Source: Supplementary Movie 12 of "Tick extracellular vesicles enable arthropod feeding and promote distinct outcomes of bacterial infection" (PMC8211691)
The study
The authors purify extracellular vesicles (EVs, small particles released by cells) from cultured tick cells and tick salivary glands, measure their size and number, and test what they do in feeding and bacterial infection.

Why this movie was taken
It is one of a set of nanoparticle tracking analysis (NanoSight) recordings comparing EVs from uninfected tick cells with EVs from cells exposed to different microbes. Here Ixodes scapularis ISE6 cells were stimulated with the extracellular spirochete Borrelia burgdorferi (10 bacteria per cell, 18 h at 34 °C, EV-free medium). The medium was then spun to remove cells and debris, passed through a 0.22 µm filter and ultracentrifuged, and the pellet was resuspended in PBS. No cells are filmed, only the particle suspension. Single greyscale panel with no fluorescent marker described; in this method particles in liquid are seen as spots of scattered laser light, so spot size is not true particle size. 640 × 480 pixels, 240 frames; frame interval and scale are not given.

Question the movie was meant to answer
What number and size of particles do tick cells release after exposure to B. burgdorferi, compared with unexposed cells?

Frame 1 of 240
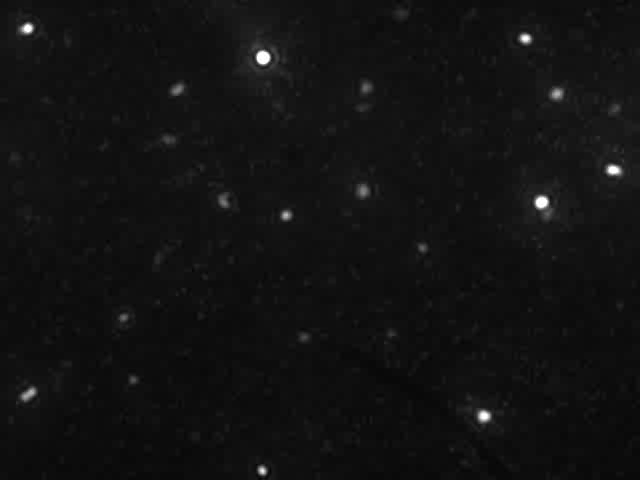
Tick ISE6 cells released these particles into their medium during 18 h with B. burgdorferi, and the vesicles now drift in PBS, cut off from the cells that made them. In animal cells generally, exosomes form as buds inside multivesicular endosomes and escape when those fuse with the plasma membrane, while microvesicles pinch directly off the cell surface. Both carry proteins, lipids and RNA, and in a feeding tick they could deliver salivary cargo to host skin. The experiment asks whether meeting a spirochete that stays outside the cells changes how many vesicles are released, or their size.

The suspension is dilute and heterogeneous: roughly two dozen particles are distinguishable, from a few intense scatterers to many faint ones. Scattering rises very steeply with diameter, so the brightest are probably larger vesicles or clumps, although depth in the laser sheet also alters brightness and produces rings. A few elongated or paired spots could be aggregates, close neighbours or motion during exposure. Light scatter cannot separate tick vesicles from protein aggregates or Borrelia-derived membrane blebs that passed the filter. One frame gives no diameter; size must come from Brownian motion, with smaller particles diffusing faster, and any effect of Borrelia needs the unexposed sample.

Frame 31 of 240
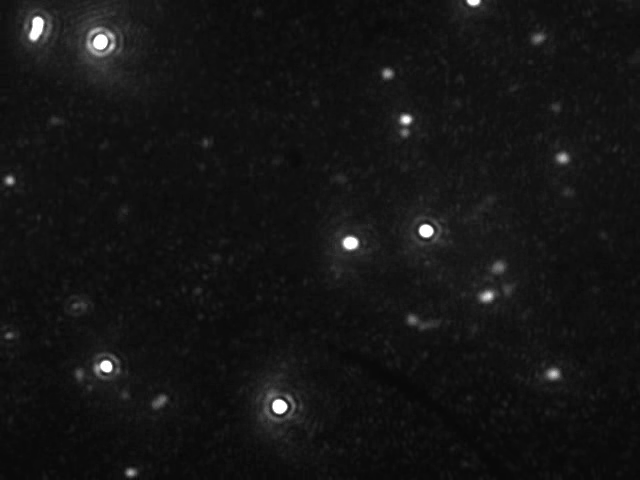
The tick-cell vesicle suspension is being carried across the chamber by slow bulk flow, with Brownian motion superimposed. Nearly all trackable particles move the same way, including the brightest ones, so this is fluid drift (pump or convection) and not propulsion. Individual steps differ in length and angle; that scatter, once drift is subtracted, carries the size information. Particles leave at one side and enter at the other, so turnover samples more of the preparation and is not new secretion.

One initially faint particle becomes one of the brightest within a few frames, then fades almost away over the last three, while a companion close beside it stays clearly visible. A laser or camera change would have dimmed both, so the brightness of each particle partly reports its own passage through the illuminated, focused layer and cannot be read simply as size. Several intense scatterers look elongated in one frame and round in the next, favouring motion during exposure over a rigid clump. The spacing between the bright particle and its companion also widens steadily, so they are probably two separate particles. Neither vesicle identity nor an effect of Borrelia can be read from this.

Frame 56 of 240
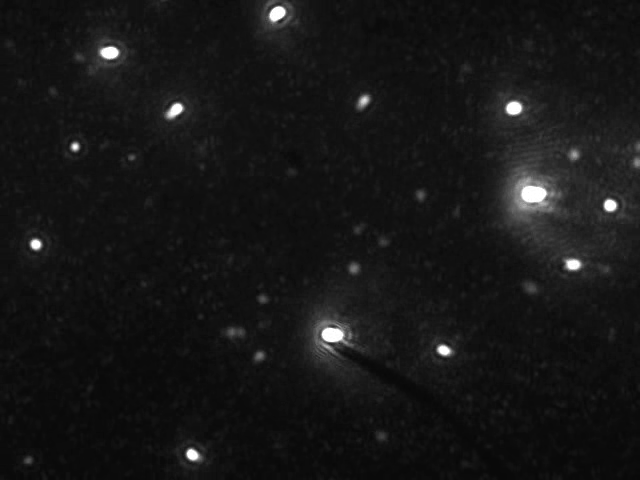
The vesicle suspension is still being carried by the same steady flow: four well-separated bright particles each travel about a quarter of the field width, while their sideways displacements differ more, as Brownian motion on top of drift would produce. With drift this large, it must be subtracted before diffusion can give a particle size.

The particles also change depth. One initially faint particle brightens until it is among the strongest scatterers, while a ringed particle ahead of it dims; another fades and apparently recovers. Fusion, swelling or lysis of vesicles is a less likely explanation, because the changes go both ways and no merging is visible. Instead, particles are probably moving in and out of the focused laser sheet, so the number detected at one moment undercounts small, weak scatterers.

The dark line beside the newly bright particle stays fixed as others cross it, so it is a chamber or optical feature, not a tail or attached spirochete. Particles keep entering upstream, and their abundance still says nothing about Borrelia without the unexposed sample.

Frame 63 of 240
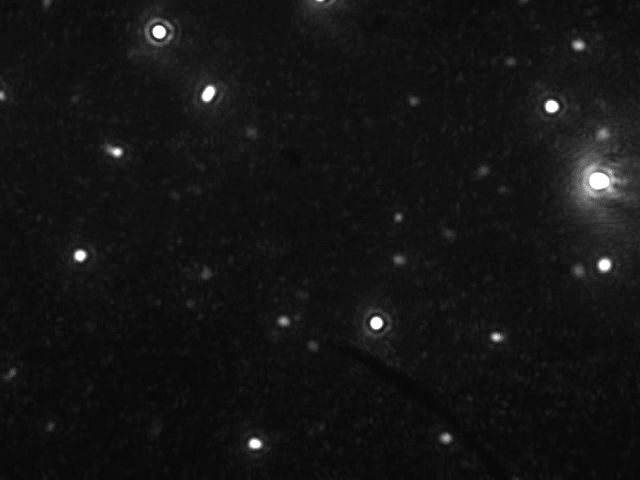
The tick-cell particles keep riding the same drift, but each also takes its own Brownian walk: over these seven frames the forward travel of clearly trackable particles differs about twofold. The intense, haloed scatterer gains almost its whole gap on a particle that began well ahead of it, so the two are not bound together. The brightest particle also being among the farthest-travelled does not make it fast-diffusing or small, because flow may differ with depth and a single net displacement is mostly drift.

Three moderately bright particles fade together around the middle of the interval and then recover, while their neighbours stay bright. A vesicle that had lysed should not regain its scatter, so brief excursions out of the best-lit layer are more likely; locally uneven illumination could also contribute. The particle that was beside the dark line has moved on and lost its glow, while the line stayed behind, supporting the earlier reading that they are separate. No response to Borrelia can be inferred from this.

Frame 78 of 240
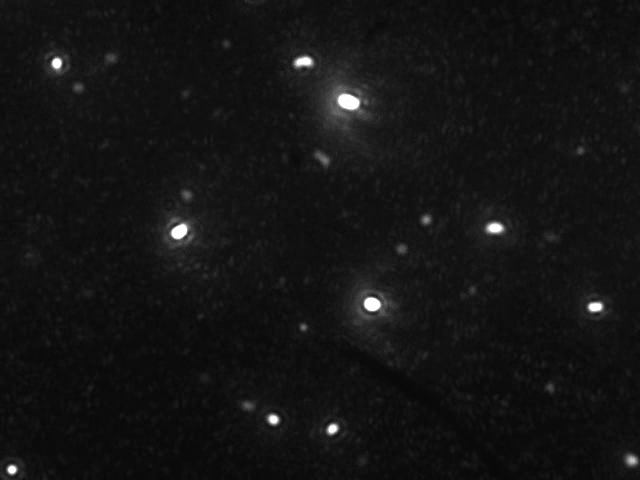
The vesicle preparation has largely renewed its set of bright particles through drift and changes of depth, not through secretion, since no cells are present. The most intense scatterer left downstream, while three initially faint particles brightened, two of them gaining haloes. The haloed particle near the fixed dark line is one of these newcomers: the ringed particle seen there earlier moved on and faded to near the detection limit. Another bright particle dimmed and then recovered. Opposite changes in neighbours argue against wholesale lysis or aggregation and favour movement through the illuminated layer.

Most bright particles advanced about one-eighth to one-seventh of the field, but a late arrival lagged well behind, through Brownian motion, slower local flow or both. Several now look stretched along the drift, supporting motion blur over rigid clumps. Because the medium passed a 0.22 µm filter, any truly larger particles would probably be vesicles clumped during ultracentrifugation. Brightness therefore cannot sort exosomes from microvesicles, or reveal a Borrelia effect.

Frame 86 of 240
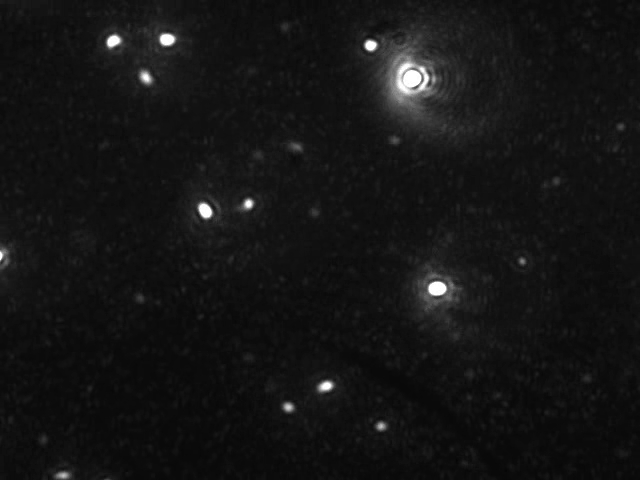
The tick-cell particles keep drifting together, and the preparation now gives a direct look at one close encounter. A faint particle starts just behind a bright haloed neighbour's leading side, passes close beside it, and pulls well ahead. The pair does not remain joined, which argues against sticking or fusion, though the two may have been at different depths. The haloed particle advances less than half as far as most bright particles; backward Brownian steps, slower flow at its depth, or both could explain this, so the lag alone does not mean it is large.

Two faint particles upstream brighten, while a bright one downstream drops abruptly to near the detection limit. The strongest scatterer gains broad rings without any visible contact, most likely a defocus change rather than vesicle swelling. Briefly doubled particles become single again, favouring motion during capture over rigid vesicle pairs. None of this measures secretion or a Borrelia effect.

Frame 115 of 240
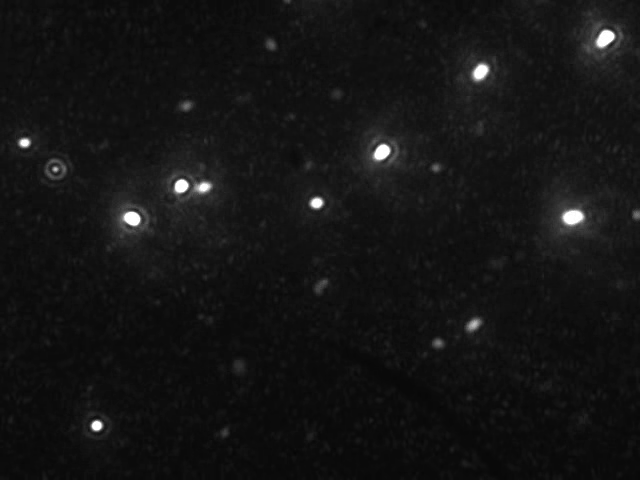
The tick-cell vesicle preparation is still being carried by bulk flow, now clearly oblique, with the bright particles sharing a sideways shift as well as forward travel. Three bright particles that can be followed throughout each advance nearly 30% of the field width, agreeing within about a tenth. Drift accumulates with time while Brownian displacement grows only with its square root, so these long paths converge. Both strongly haloed particles from the last note now keep pace, which makes a chance backward Brownian excursion likelier than persistently slow flow for the earlier lag.

The strongest scatterer loses its broad rings and becomes compact as it travels, supporting defocus over vesicle swelling. Farther along the flow, a bright particle fades just as a faint one behind it becomes intense and haloed; this is an exchange between two particles, not one stalling. The central pair's spacing keeps changing, arguing against a rigid clump. None of this measures a Borrelia effect.

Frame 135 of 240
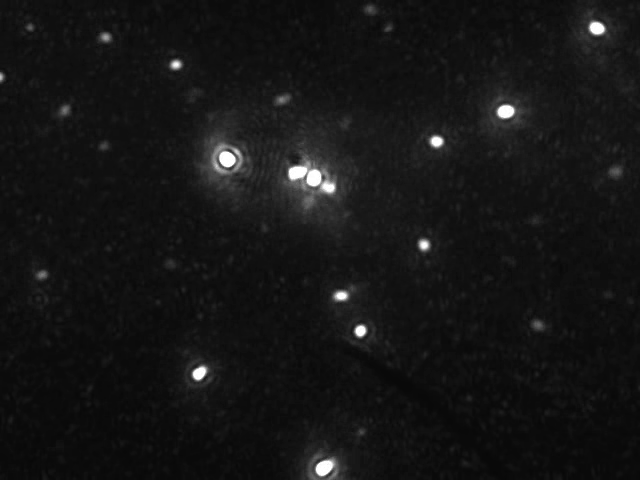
The tick-cell vesicle preparation now shows its closest encounter so far. Two bright particles first drift slightly apart, then close until their images overlap, and end distinguishable again, with a gap larger than at closest approach. That argues against fusion, but the images could overlap at different depths, and weak or recent sticking is not excluded. Their identities may also have swapped during the overlap. A third particle appears faintly at their leading side partway through and brightens into a short chain of three. It probably came into the illuminated layer, although loosening of an existing clump remains possible. Software could count such a group as one large particle, or lose its tracks.

The pair shifts sideways far less than its bright neighbours, as independent Brownian steps could produce. The haloed particle behind it gains rings and advances least. Several faint particles elsewhere brighten while the strongest scatterer leaves downstream, so the population being sampled continues to turn over, without evidence of secretion or a Borrelia effect.

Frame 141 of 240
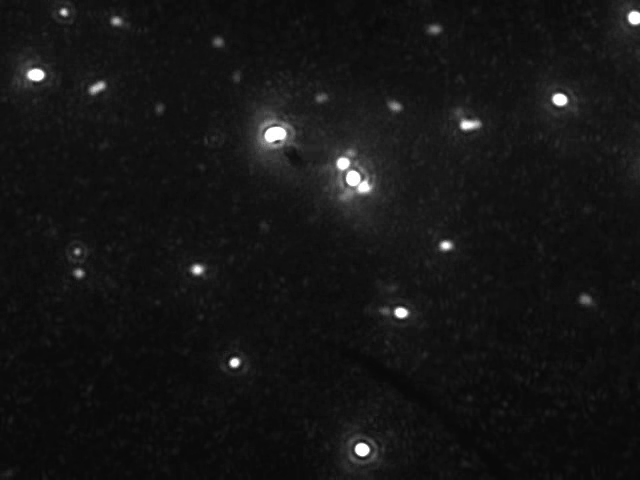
The tick-cell particles in the chain of three now behave like a loosely travelling group. Their images run together and then come apart, while the line through them turns by roughly 25 degrees and their spacings vary. That argues against fusion or a rigid clump, though three particles staying close while most neighbours drift sideways keeps weak tethering possible. The dark patch once touching the chain stays put as the chain leaves, so it is a fixed optical feature, like the dark line.

A second pair, beside that line, closes to near contact. The trailing particle then dims until only a faint spot remains beside its bright neighbour. This could pass for fusion, but the partner shows no obvious gain and the faint spot remains distinct, so loss from the illuminated layer is more likely. Another particle advances less than half as far as the fastest, consistent with Brownian steps or slower local flow. Upstream, faint particles brighten, one gaining a halo. Nothing here reports on Borrelia.

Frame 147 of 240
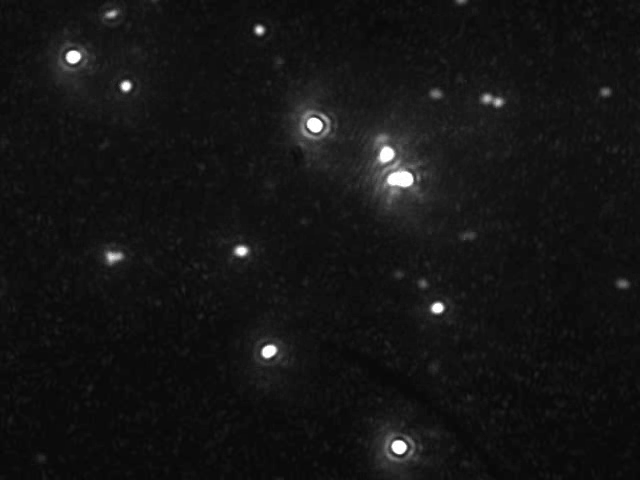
Two of the three chained tick-cell particles now keep their images in contact or overlap, while the third backs away from them by nearly half its original spacing. The close pair turns until it lies almost along the flow, and its brighter member appears to change, possibly because identities swapped. The third particle's departure weakens the idea of one tethered trio. The closer two could be weakly stuck after ultracentrifugation, but may simply overlap at different depths.

The possible fusion beside the dark line now looks still less likely: faint spots remain distinct and end farther from the bright particle, which gains no lasting brightness. Upstream, two faint particles draw into one irregular image, another encounter whose outcome is unresolved. Downstream, a haloed particle fades while still moving with the flow, and a bright particle dims as its faint neighbour strengthens. These opposite changes again fit movement through the lit layer better than lysis.

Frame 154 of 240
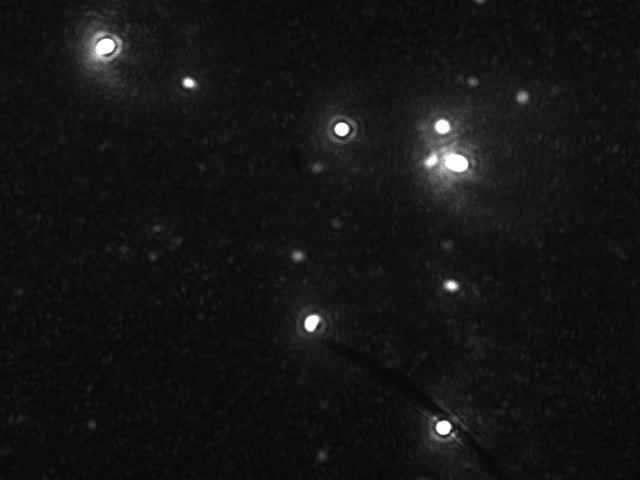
The close pair in the tick-cell trio comes apart, so neither fusion nor lasting sticking is needed to explain their contact. Their images merge, turn obliquely and then separate with a visible gap, after which the smaller one dims while the larger stays intense. The third particle remains nearby but shifts independently, further weakening the tethered-trio idea.

Beside the dark line, a faint particle trailing a bright one brightens to match it, and the two close to near contact. The leader then weakens and only one spot remains, without extra brightness. The survivor is probably the former follower, so tracking it as the original leader would understate displacement and bias the size estimate. Coalescence is not strictly excluded.

The unresolved upstream encounter also ends in separation: two spots part, then both fade. Repeated brief contacts without stable joining suggest that many apparent clumps here are chance overlaps in depth, with no evidence about Borrelia.

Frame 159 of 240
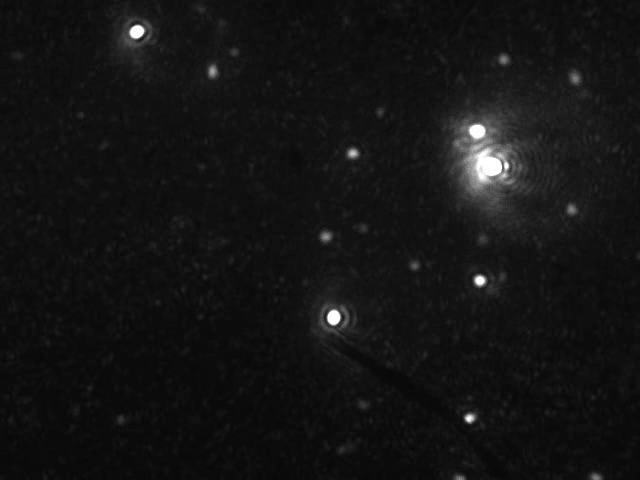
The smallest member of the tick-cell trio leaves its intense partner, passes beside the third particle, and then dims until it is lost in the glare. It fuses with neither, which further supports an independent particle. The two bright members, however, keep almost the same spacing and shift sideways opposite to most neighbours. A shared local flow at their depth is likely, and weak coupling is not excluded, although a clear gap separates them. The larger gains broad rings, and with no visible merger this is probably defocus.

Upstream of them, a haloed particle fades within about two frames while continuing along its path, as a faint one behind it strengthens. Linking bright to bright would swap their identities and corrupt the step lengths used for sizing.

The particle crossing the dark line breaks into stripes for one frame, then reappears as one spot, smaller and dimmer: probably diffraction at the obstruction, not vesicle breakup. None of this tests Borrelia's effect.

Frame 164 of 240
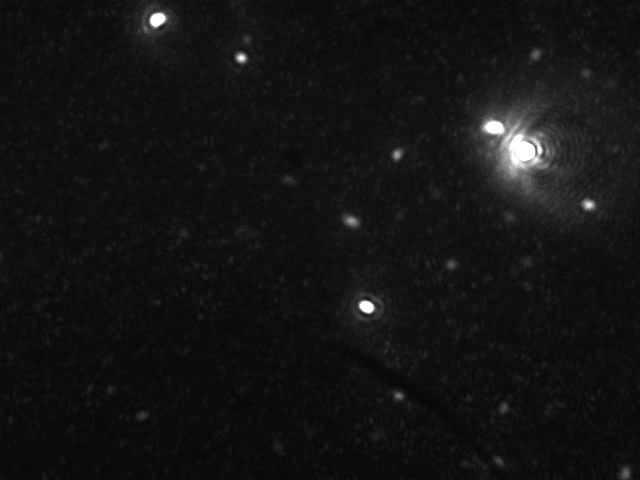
The two bright particles left from the tick-cell trio now move independently, which weakens the last note's suggestion of shared flow or coupling. Over five frames the larger travels about twice as far as the smaller. Their gap first narrows, then reopens, and the line through them turns by about 30 degrees. The larger also shifts sideways with most neighbours, so its earlier opposite shift was probably a chance Brownian excursion.

For one frame, two faint spots appear beside the smaller member, then are lost again. One may be the trio's missing third particle, but this is too brief to follow. Small vesicles can therefore hide in a strong scatterer's glare and go uncounted.

Between the pair and the dark line, a bright particle and its faint companion fade together within about two frames but keep drifting, while a faint particle beside the line brightens. The particle that crossed the line earlier dims until it is lost for a frame, and a weaker spot then resumes just ahead on its path, probably the same particle. Gaps like these break tracks into short pieces that give poor size estimates, and none of this tests Borrelia's effect.

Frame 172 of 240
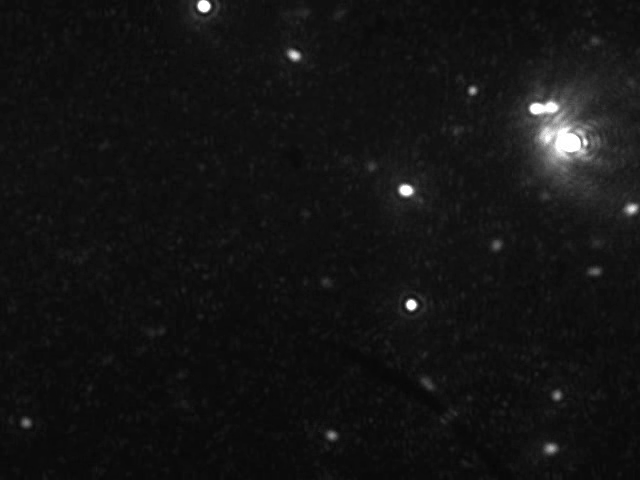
The smaller bright member left from the tick-cell trio turns out not to be a lone particle: its single image separates into two touching spots, one moves clear, and the remaining bright one then resolves into a close pair. Vesicle fission would not readily explain such rapid repeated separation. More likely, independent particles were overlapping in depth, though a loose aggregate coming apart, or one spot entering from the large scatterer's glare, is possible. The last note's track of that member therefore probably mixed several particles. The detached spot then dims into the glare.

Nearby, the ringed particle above the dark line drops sharply and recovers within about three frames while still drifting, which argues against lysis. Another upstream of the pair brightens steadily as it shifts sideways, and one fades as a different particle appears downstream. These fit passage through the illuminated layer. Overlap here would undercount particles and distort step lengths; none of it tests Borrelia's effect.

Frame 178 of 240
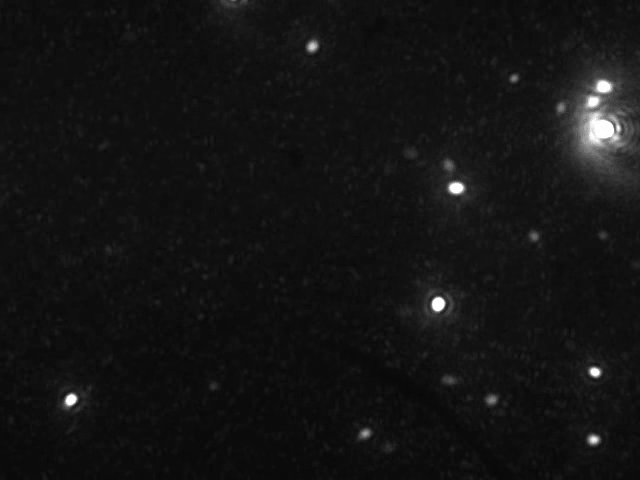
The touching pair beside the strongest scatterer comes apart for good, so these tick-cell particles were neither fused nor firmly clumped. The two separate over about three frames; one stays bright while the other fades within the last two, still drifting with the group. A third spot emerges from the large scatterer's glare, merges with it, reappears, and finally stands clear between the bright ones. It may be the detached spot last seen dimming there, which supports independent particles over vesicle fission, though loose clumping beforehand remains possible.

Upstream, a faint companion appears beside a bright particle and persists for three frames. The bright one shows no matching loss, so entry into the illuminated layer is likelier than budding. The ringed particle above the dark line dims for one frame and recovers again, further against lysis, while a far-upstream particle brightens and gains a halo. Forward travel differs more than twofold among bright particles, as Brownian steps or uneven flow would produce. Borrelia's effect remains untested.

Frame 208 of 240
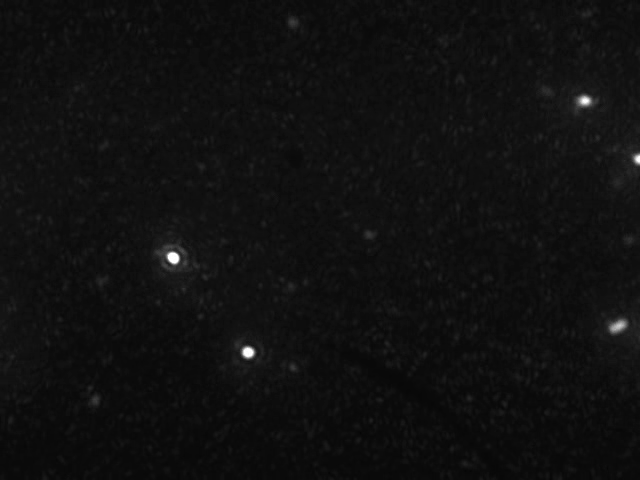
The tick-cell vesicle suspension keeps drifting steadily. Two bright particles far apart each advance about 28% of the field, despite uneven early steps, as expected when drift outweighs Brownian motion over longer intervals. The strongest scatterer and its neighbours leave downstream, and fewer than half as many bright particles are distinguishable at the end. Because no cells are present, this is a sparser stretch of suspension passing through. A particle needs about a hundred frames to cross the field, so successive frames count many of the same particles, and particle number needs averaging over several fresh fields, not just many frames.

The ringed particle above the dark line alternates between doubled and single, dims and recovers several times, and only then fades to a faint spot as it drifts. Those returns to a single bright spot argue against breakup and favour motion during capture with repeated excursions out of the best-lit layer. A haloed upstream newcomer also doubles but soon returns to one bright spot. Beside it, another particle dims, brightens, dims and brightens along one plausible path; depth changes fit, but a tumbling irregular clump could do this too. Downstream, one of two faint particles brightens without its bright neighbour weakening, arguing against an identity exchange. None of this tests Borrelia's effect.

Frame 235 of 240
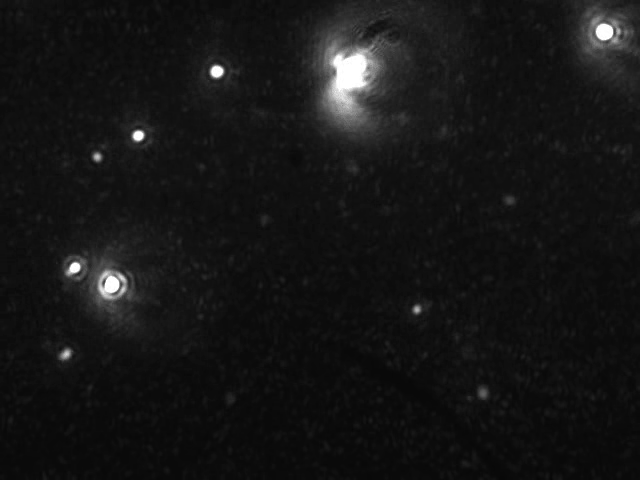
The tick-cell vesicle preparation refills with unusually strong scatterers, which supports reading the previous sparse view as a sampling fluctuation. One particle, faint for several frames, brightens into an irregular, saturated glare while drifting about a quarter of the field. A second, farther downstream, rises from a faint spot to an intense one with broad rings. No visible partner merges with the first, and both are probably entering the intense part of the laser sheet. Scattering this strong hints at large vesicles or post-filtration clumps, whose glare could hide small vesicles.

Upstream, two ringed particles enter one behind the other, about seven frames apart, and then advance with nearly constant spacing until the trailing one dims. Striped interference fills the clear gap between them, so shared flow with small Brownian steps is likelier than contact, though weak tethering is possible. Behind a bright newcomer, an adjoining faint spot falls back, consistent with a chance overlap separating.

The two bright particles followed earlier both fade. The haloed one does so after a brief recovery, probably by leaving the lit layer. The other shows diffraction stripes as it reaches the tip of the fixed dark line, then dims and is lost just past it, so obstruction may contribute. Borrelia's effect remains untested.

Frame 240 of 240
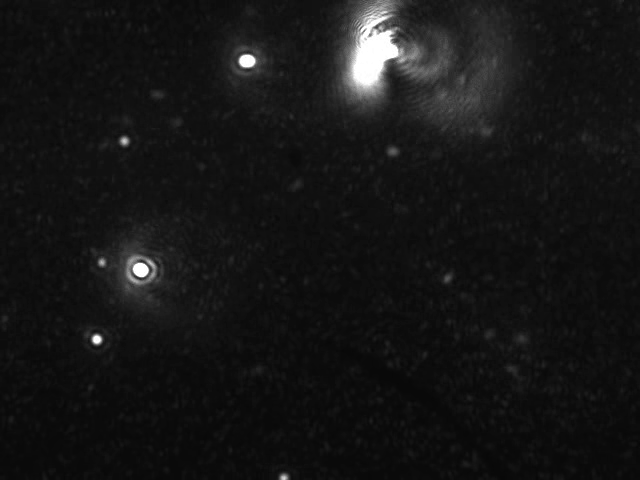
The tick-cell vesicle preparation ends the recording as it began, carried by bulk flow and constantly exchanging its visible particles. Four clearly trackable particles each advance about 5% of the field, with sideways steps that vary more.

A bright upstream particle fades within about three frames, leaving at most a faint spot on its expected path, while its dimmer follower persists behind. Comparing endpoints alone would make them one particle that moved backward. In the ringed pair, the trailing member drops to about a third of its peak brightness and then partly recovers, while its partner does not brighten; that favours a brief excursion out of the lit layer over loss or merging. Their spacing barely changes, so weak tethering remains possible, though the line through them turns.

The most intense scatterer's glare changes shape repeatedly. A tumbling clump could do this, but a fixed dark feature lies across its path, so diffraction is also likely.

Nothing here shows vesicle fusion or lysis. An effect of Borrelia on vesicle number or size needs drift-corrected tracks from many frames, compared with unexposed cells.

